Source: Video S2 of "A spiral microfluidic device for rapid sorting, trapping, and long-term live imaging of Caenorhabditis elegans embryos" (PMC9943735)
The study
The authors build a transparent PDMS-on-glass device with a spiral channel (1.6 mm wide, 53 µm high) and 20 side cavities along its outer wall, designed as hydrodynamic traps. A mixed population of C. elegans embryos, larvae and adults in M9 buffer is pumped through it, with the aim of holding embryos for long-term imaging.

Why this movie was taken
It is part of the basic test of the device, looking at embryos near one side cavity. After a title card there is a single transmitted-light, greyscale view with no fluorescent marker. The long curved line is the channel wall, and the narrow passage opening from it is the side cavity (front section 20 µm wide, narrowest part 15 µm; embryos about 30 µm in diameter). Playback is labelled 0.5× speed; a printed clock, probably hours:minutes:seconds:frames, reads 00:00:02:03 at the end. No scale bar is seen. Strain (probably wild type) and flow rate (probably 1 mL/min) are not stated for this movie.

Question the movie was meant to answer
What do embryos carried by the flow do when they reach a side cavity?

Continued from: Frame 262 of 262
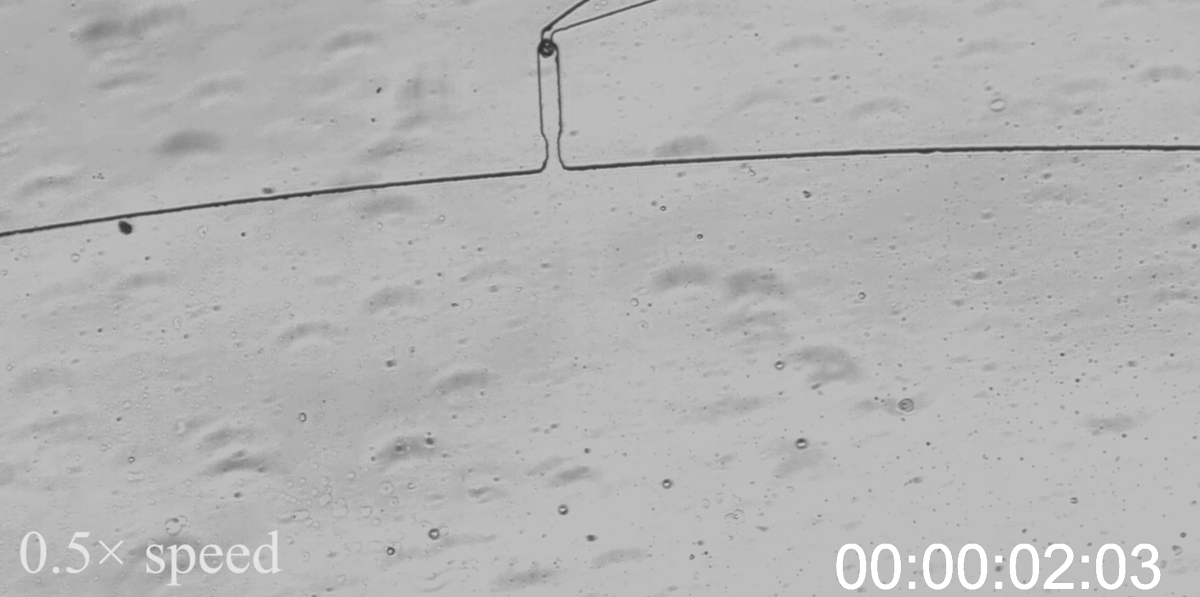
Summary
*C. elegans* embryos travel as passive, shell-enclosed ellipsoids, so M9 flow and wall contact set their paths. One embryo was already seated at the inner pinch of the side cavity when the clock read zero, and it stayed there, with an unchanged outline, until 00:00:02:03. Its stiff eggshell probably rests against the narrowing walls, though its capture was not seen. Its contents did move: bright patches inside the shell brightened slightly in the first second and, from about 01:20, one slid by 3–4 µm within a few ticks.

A second, free embryo appeared upstream at 01:03. The main stream carried it at roughly 85–175 µm per clock tick, about 3 mm/s on average if ticks are real time, scaled from an assumed embryo length of about 50 µm. It started about 150 µm from the outer wall, shifted to roughly 87 µm around the cavity mouth, and crossed the mouth between 01:09 and 01:10. It rocked both before and after the mouth and was gone by 01:19. The trapped embryo was not dislodged. Halts at 01:06 and 01:11 were held images. Neither embryo showed visible shell damage, and two seconds is too short to show development.

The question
Partly answered. At an occupied cavity, the one arriving embryo was carried past (frames 183–252, crossing the mouth between frames 217 and 218), while the occupant stayed in place (frames 126–262). This fits single occupancy and shows that this passage did not dislodge the held embryo.

The movie does not show an embryo entering an empty cavity. The authors' companion sorting movie does: an embryo starting about equally far from the wall is drawn into an empty cavity and seated within about one frame. Distance alone therefore need not explain why this one passed, and reduced inflow past the occupant is the likelier reason, since the passage itself still had empty space (frame 245). That is one case of each, and the flows may have differed, so exclusion by occupancy is supported but not established.

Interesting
First, the trapped embryo's contents moved inside a fixed outline (frames 252–262). A muscle-driven movement is likely, which would make it alive and past about the 1.8-fold stage, when muscle activity begins (PMC11189629). In the authors' long-term movie, a trapped embryo is still at bean and comma stages and moves from about 2-fold. A slight tilt of the whole embryo is the alternative. I am moderately sure. Higher magnification, and paralysed or early embryos in the same trap, would test it.

Second, the free embryo rocked between opposite tilts, with the same abrupt swing five ticks apart (frames 246–247 and 251–252). Passive wobbling in shear between floor and ceiling is likely. Its inward shift was concentrated near the mouth and lasted, as M9 leaking past the occupant would produce, but a leak that large is hard to fit past an embryo filling the passage height. Confidence in the leak is low to moderate. Tracer beads and many tracks past empty and occupied cavities would test it.

Third, the trapped embryo looks round and about as wide as the free one's short axis, so it probably stands end-on; in the companion movie an elongated embryo looks round once seated. That would place its long axis, usually the head–tail axis, along the viewing direction, affecting which events are easily imaged, although other trapped embryos in the authors' movies lie on their side. It is also about half as wide again as the mouth, so shell or PDMS probably yielded during entry. I am fairly sure of orientation, less so of which yielded. Confocal stacks, filmed entry, and hatching rates against untrapped siblings would test both and any harm.

